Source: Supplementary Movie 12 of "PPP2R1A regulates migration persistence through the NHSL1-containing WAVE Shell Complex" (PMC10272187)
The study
The authors study how human cells control migration persistence, meaning how long a cell keeps its direction. They alter PPP2R1A, a scaffold subunit of the PP2A phosphatase, and track migrating cells.

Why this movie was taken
It compares single MCF10A cells (non-transformed human mammary epithelial line) in a 2D random migration assay, in which dishes are coated with fibronectin. Six labelled panels. Top, left to right: parental MCF10A; PPP2R1A knockout (KO); KO stably expressing FLAG-GFP wild-type PPP2R1A. Bottom: KO expressing FLAG-GFP PPP2R1A with the tumour-associated mutation P179R, R183W or W257C. Images are greyscale, apparently transmitted light; GFP is not shown. Red lines appear to be the tracks of individually followed cells; not every cell is tracked. The printed clock runs from 00:00 to 07:50 h over 48 frames, about 10 min apart. Scale bar (bottom left) 40 µm.

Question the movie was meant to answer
How do the paths and movement of single cells compare between parental cells, knockout cells, and knockout cells given wild-type or mutant PPP2R1A?

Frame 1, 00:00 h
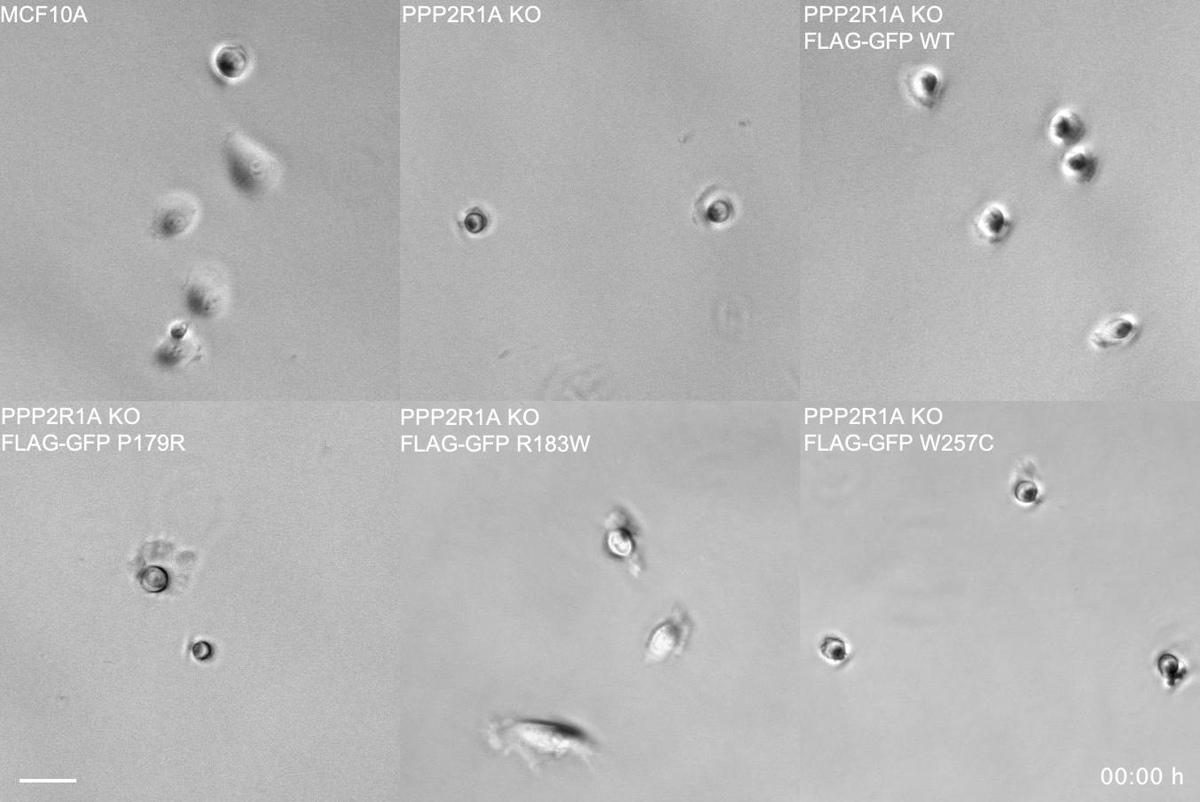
Single mammary epithelial cells are adhering to fibronectin, where each must break its own symmetry and choose a direction without neighbours to guide it. In cells like these, integrins grip the matrix while Rac1, the WAVE complex and Arp2/3 build branched actin that pushes out a flat lamellipodium, and myosin contraction draws in the rear. A cell stays on course as long as feedback renews protrusion at the same front. PPP2R1A is the scaffold that joins PP2A's catalytic subunit to its regulatory subunits, so losing it should alter dephosphorylation of many substrates. In other work, P179R weakens binding of both catalytic and regulatory subunits [PMC13276999], whereas R183W still binds the catalytic subunit [PMC4895347], so the mutants may differ in what they can restore.

The cells start at different stages of spreading. Several parental cells are already flattened with broad, smooth margins, although soft focus blurs their edges; one carries a small refractile round body, probably a rounded cell or fragment stuck to it. Both knockout cells, most wild-type-rescued cells and the W257C cells are compact and rounded. One P179R cell extends a ruffled, fan-like lamella to one side, and the R183W cells are elongated with ragged edges. With so few cells, these differences may reflect attachment timing or cell-to-cell variation rather than genotype. No tracks exist yet, so persistence cannot be judged.

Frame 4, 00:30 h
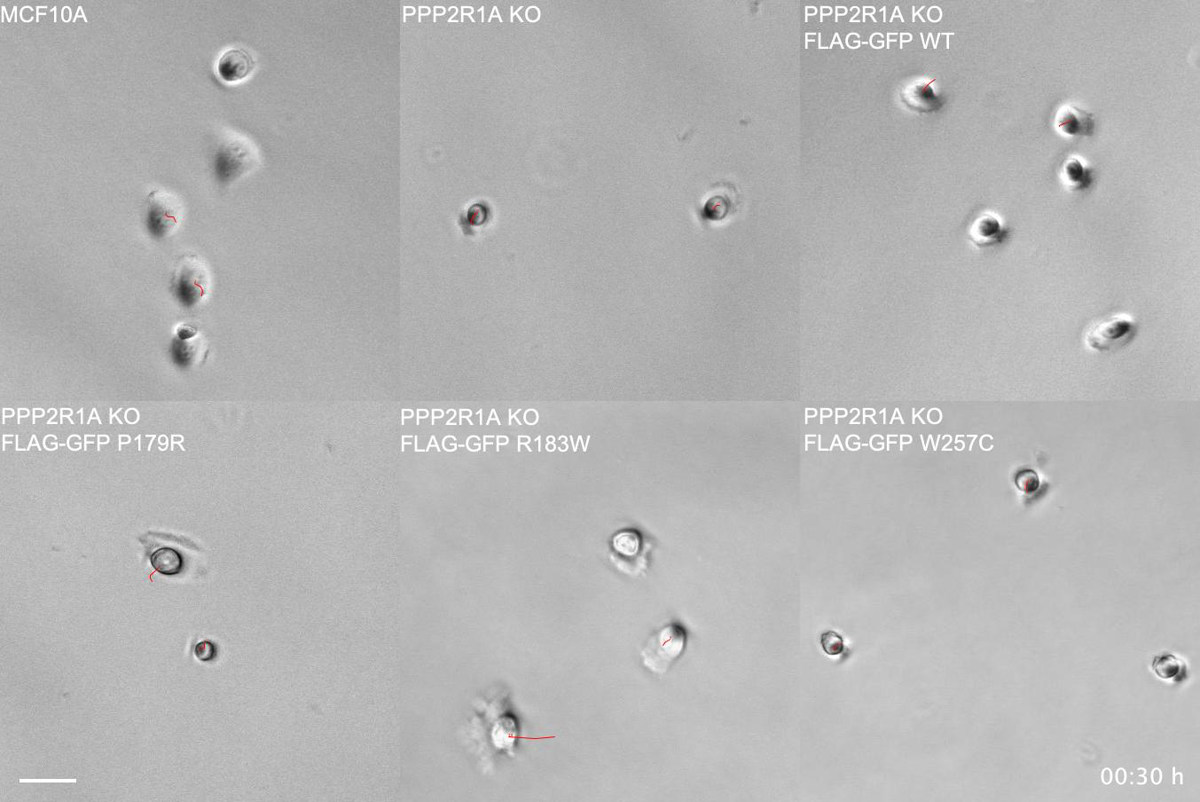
The cells begin converting protrusion into displacement, but they differ in whether one front wins. The lower R183W cell moves furthest: its long trailing end collapses within about 20 minutes while a ruffled lamella persists on the opposite side, giving a nearly straight track of roughly 30 µm. Some of that length is the body springing forward as rear adhesions release, probably under myosin tension, so it does not yet show sustained steering. The larger P179R cell pulls its body toward its existing fan, whose scalloped edge narrows into a smoother arc, as expected if protrusion is renewed at the same front.

The upper W257C cell instead extends lamellae on alternating sides and barely moves, suggesting competing fronts. Both knockout cells protrude small lamellae yet stay almost in place. The tracked parental and wild-type-rescued cells make only short, sometimes bent paths. Half an hour is too brief, with too few cells, to rank genotypes by persistence.

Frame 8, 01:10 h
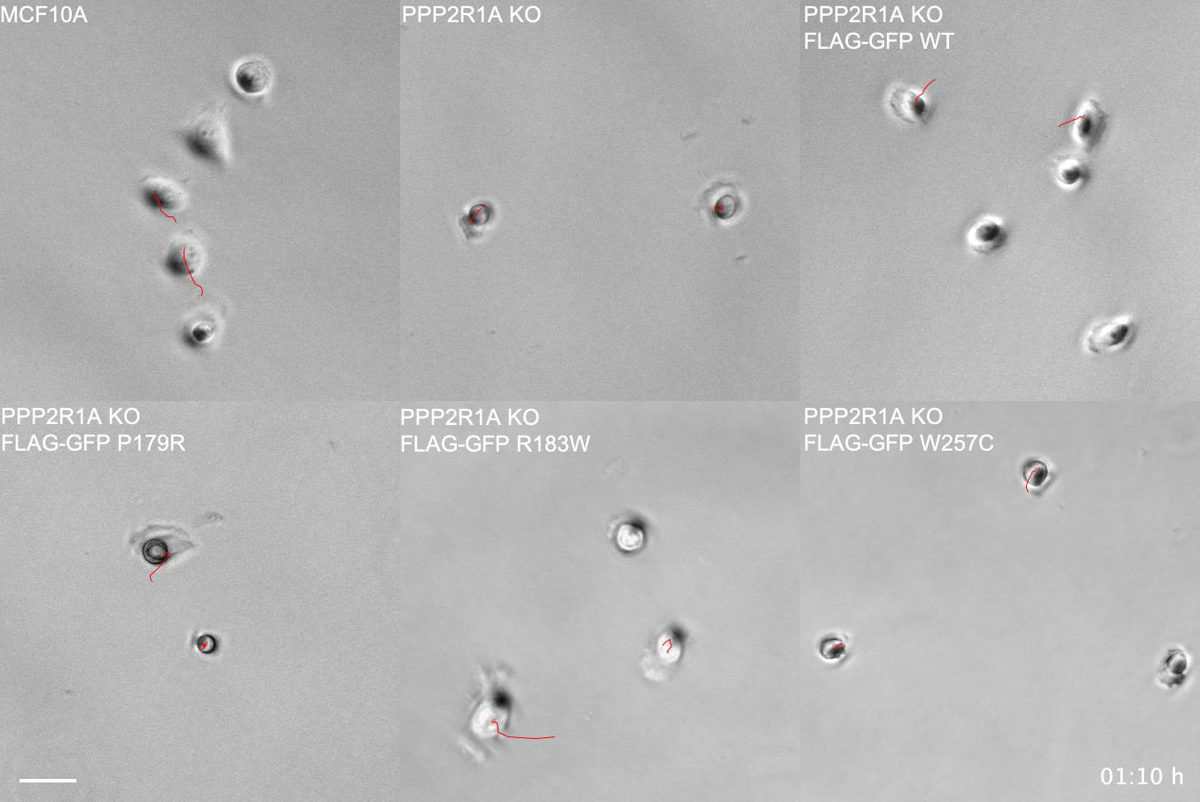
The parental cells now keep one front going for longer. Both tracked cells extend smooth, gently curved paths in roughly the same direction, and the lower one covers about 25 µm in 40 minutes, as expected if each round of adhesion and branched-actin assembly renews protrusion where the last one succeeded. The two tracked wild-type-rescued cells also keep fairly straight paths, but move more slowly.

The mutant cells that had been leading lose direction. The lower R183W cell slows and bends its path nearly at right angles as its broad lamella gives way to protrusions at opposite ends, so its early sprint was probably mostly rear release. In the larger P179R cell, the front did not stay put as I suggested earlier: lamellae spread to both sides, then shift around the body, which briefly steps back. Both knockout cells keep protruding with little net movement, one of them around much of its margin, so they can make lamellae but have not polarised enough to travel. These are still only a few cells.

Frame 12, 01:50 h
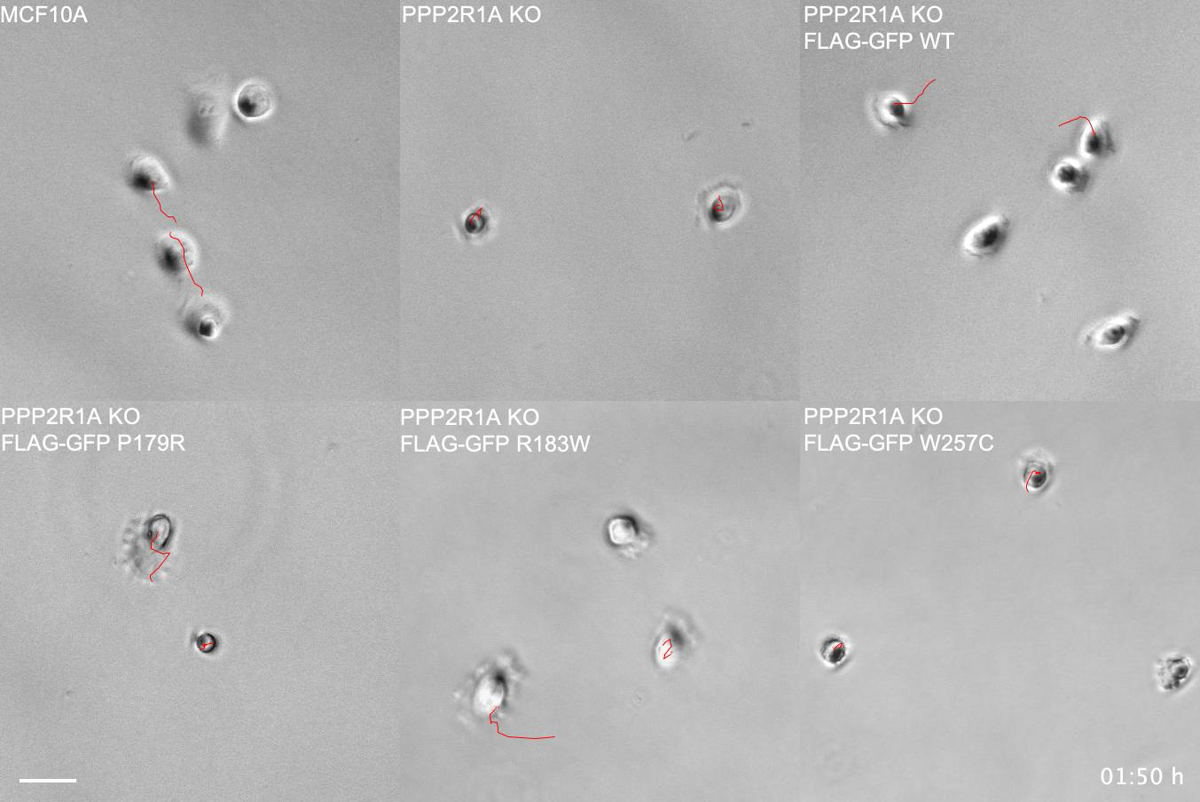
The two tracked parental cells now differ. The upper one keeps renewing protrusion near the same front and advances about 15 µm in 40 minutes, much as before, while the lower one gains less than 10 µm and its path hooks at the end, as if its front is failing. An untracked rounded parental cell moves 15–20 µm and arrives beside a flattened neighbour, so rounding does not by itself prevent travel.

Rescued cells are not uniformly straight, contrary to the impression at 01:10. One makes a gentle bend and pushes on, while the other turns through roughly a right angle and comes up against a neighbour, so contact may now influence its steering.

In the larger P179R cell, the dominant lamella relocates from one side of the body to the opposite side, and the track zigzags. The middle R183W cell similarly swaps its main lamella between poles with little net movement. These cells can clearly build broad protrusions; what probably fails is the feedback that keeps one site dominant. Both knockout cells stay nearly in place, and the upper W257C cell's lamellae still shift around its margin.

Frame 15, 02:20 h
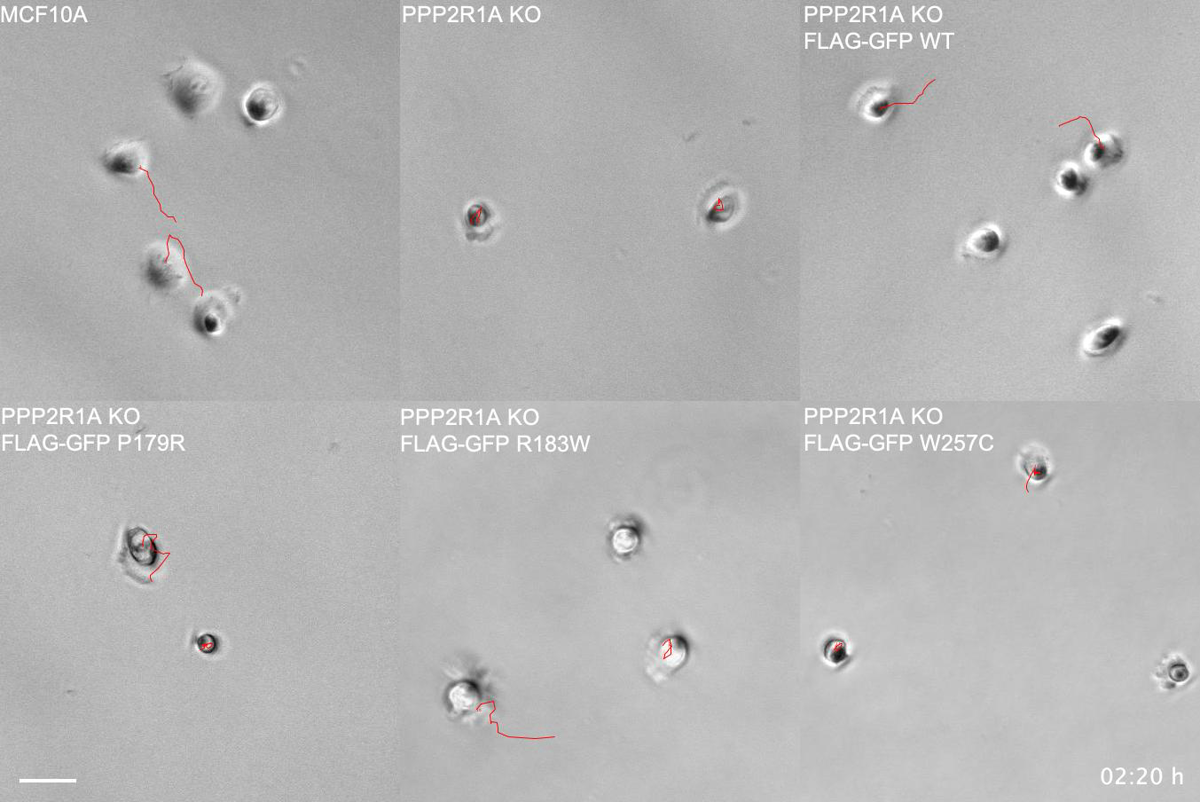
A parental cell also loses its original front: the lower tracked one turns back, retracing about 15–20 µm nearly opposite to its earlier course; the hook in its path at 01:50 was the start. So parental steering is not uniformly persistent. The upper tracked cell holds its heading, stretching along it and then shortening as its rear draws in, consistent with adhesion release and myosin contraction behind a maintained front.

Two untracked parental cells meet and part. The rounded one draws a pointed process toward its flattened neighbour at 02:10, then withdraws it, while the neighbour moves more than 20 µm and is clear by 02:20. Contact inhibition of locomotion could contribute, although the neighbour's lamella already faced its direction of travel.

Among rescued cells, one advances roughly 10 µm behind a broad leading lamella, while the other continues past its close neighbour, so contact has not stopped it.

The lower R183W cell makes a sizeable step, pulling its body toward a ruffled fan, but that fan shrinks within 10 minutes and protrusions appear on other sides. The larger P179R cell's track folds back. Both knockout cells keep protruding without travelling, suggesting that polarity or traction, rather than lamella formation, limits them.

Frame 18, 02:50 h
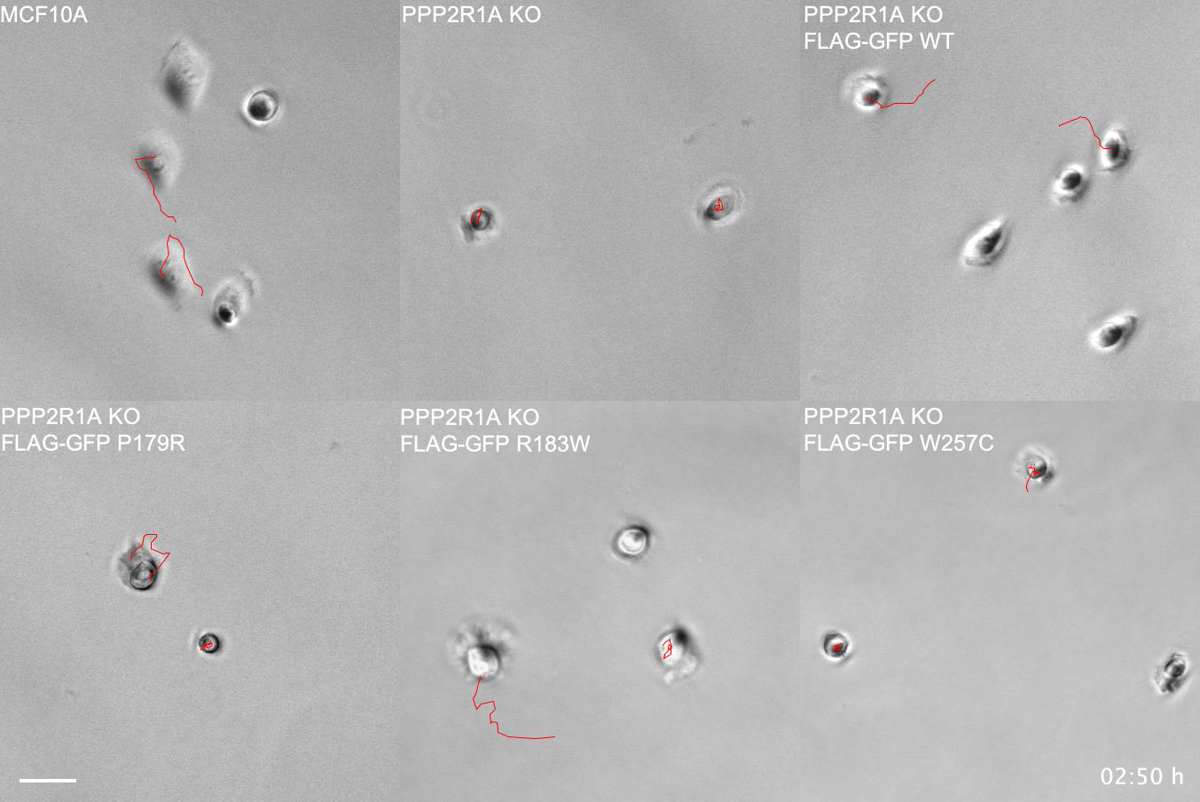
The remaining tracked parental cell now loses its front. The upper one turns sharply and moves about 15 µm almost back across its own body, so the shortening I read at 02:20 as rear retraction behind a maintained front may instead have been the start of repolarisation. The untracked cell beside the lower tracked one shows the steadier mode: a lamella stays on the side facing away from that neighbour, and the body follows by roughly 10–15 µm.

Polarity also varies among mutant cells. The lower R183W cell moves about 25 µm toward a side where ruffling keeps returning, so this mutant scaffold does not prevent a directed run. In the larger P179R cell, the body swings across its spread area and back within 20 minutes, as if traction switched between competing lamellae. The middle R183W cell again shifts protrusions around its margin. Rescued cells advance slightly or elongate, while both knockout cells remain nearly in place. Individual turns therefore still cannot separate genotypes.

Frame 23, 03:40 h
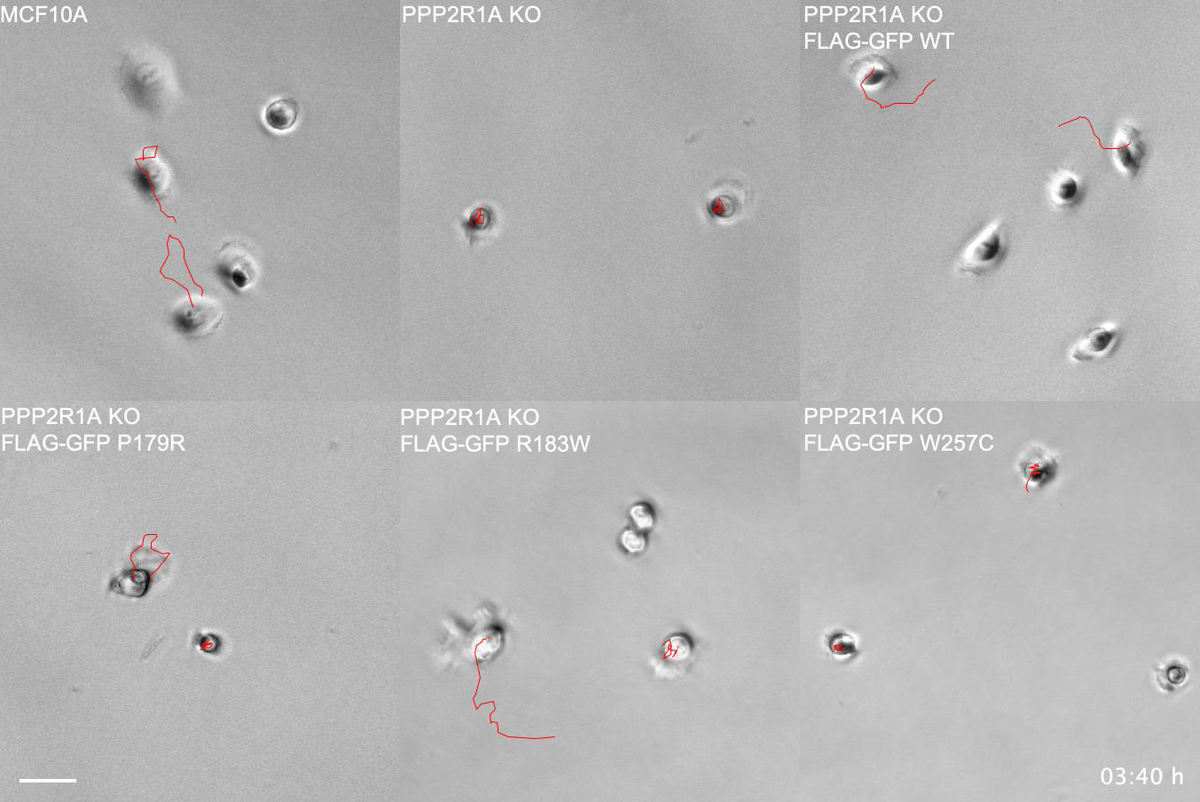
An untracked R183W cell enters division. It stays round from 02:50, then between 03:30 and 03:40 two smaller, closely apposed bodies replace it, with no other cell near enough to have moved in. Its rounding was therefore probably mitotic rather than failed spreading. PP2A helps control mitosis in other cells, so this one knockout-background cell evidently keeps enough function to form a cleavage furrow; whether the two bodies separate fully cannot be seen yet.

The lower parental cell holds its reversed heading for about 35 µm, so its turn was repolarisation into a new run rather than loss of polarity. It passes close beside its untracked neighbour, which follows its own lamella the opposite way; contact may reinforce their separation. The upper parental cell sends out a narrow process, withdraws it, and nearly closes a loop.

One rescued cell turns smoothly as its front gradually reorients. The lower R183W cell moves on, but ruffling then spreads to opposite sides. P179R's body still swings between lamellae. One knockout cell keeps a lamella on the same side without advancing, pointing to weak traction or rear release there rather than unstable protrusion.

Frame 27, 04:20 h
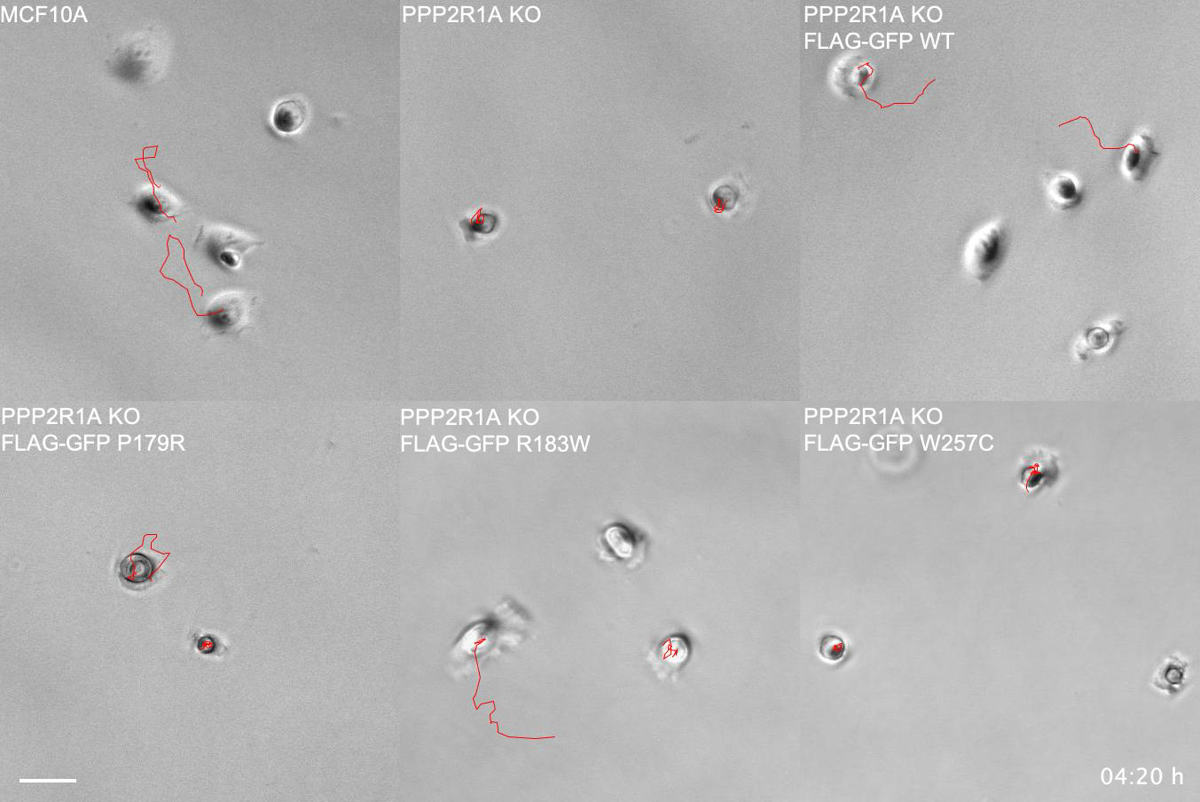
The lower parental cell shows how a turn can follow a lamella already in place: its spread side faced away from its old path, and the body now swings nearly sideways into it, covering about 20 µm. The upper parental cell moves a similar distance away from its loop, back over its first track, so it too has repolarised into a new run.

The dividing R183W cell does not give two clear daughters: its two bodies stay pressed together until 04:00, but by 04:10 the cleft is lost and one oval mass with small lamellae is spreading. Cleavage may have regressed, or completed daughters may overlap; without nuclei I cannot tell.

The lower R183W cell stalls between broad lamellae at opposite poles, probably a traction tug-of-war. The larger P179R cell spreads both ways, shifts, then rounds up, while the smaller one, a compact sphere until now, begins at 04:10 to push out small lamellae on more than one side without travelling. One rescued cell also hooks back as its lamella relocates. The knockout and W257C cells still barely travel.

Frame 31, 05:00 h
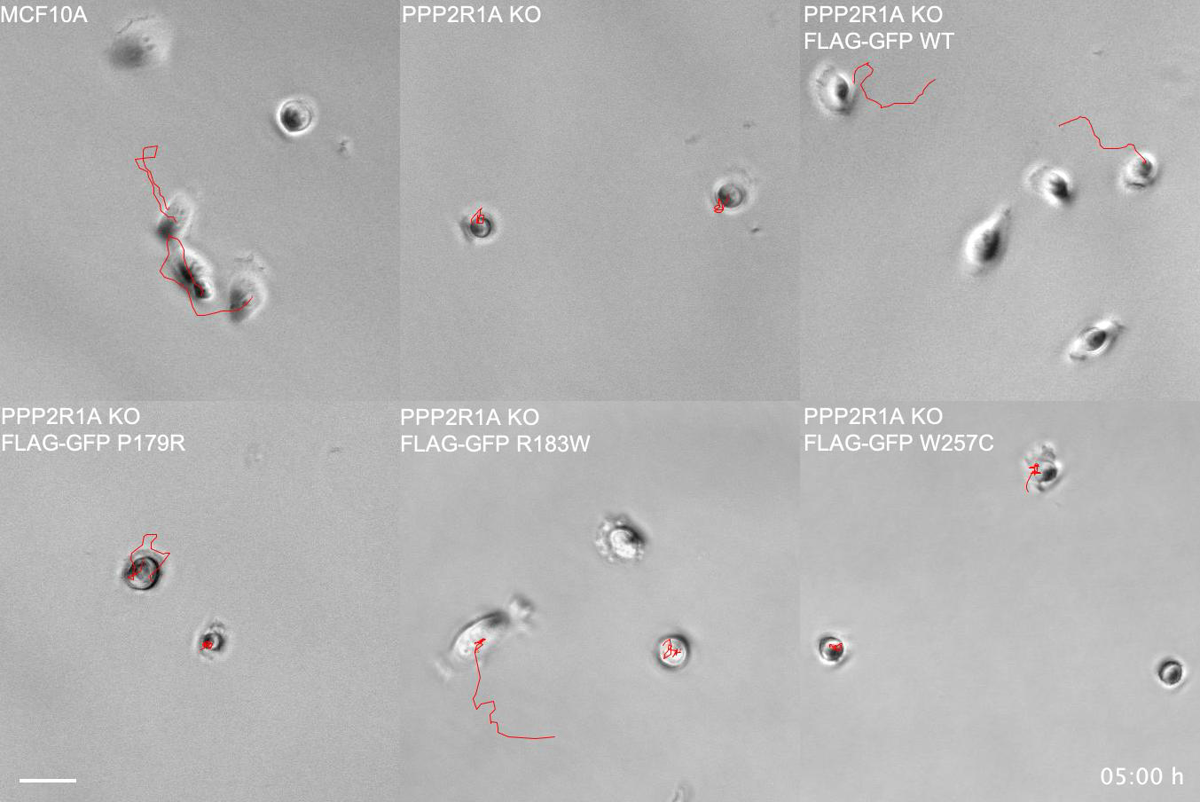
The parental cells keep the headings they took up after turning. The upper tracked cell follows its earlier path back to about its starting point, and the lower one moves about 20 µm behind a broad fan that stays on the side facing away from its neighbour. The untracked neighbour repolarises, moving roughly 30 µm to lie between them. It briefly touches the lower cell at 04:50, which then moves clear, and by 05:00 it nearly reaches the upper one, so contact may reinforce the lower cell's front.

Rescue with wild-type scaffold also supports polarised spreading here: the hooking cell pulls toward its relocated lamella, one compact cell opens a one-sided lamella, and another lengthens into a spindle.

The lower R183W cell remains stalled while one pole thins to a stalk with a small knob, probably losing its tug-of-war. The middle R183W and right W257C cells round up and stay round, from mitosis or weakened adhesion. The possible R183W divider remains one mass, now with blebs. P179R's lamella is short-lived, and both knockout cells stay nearly in place.

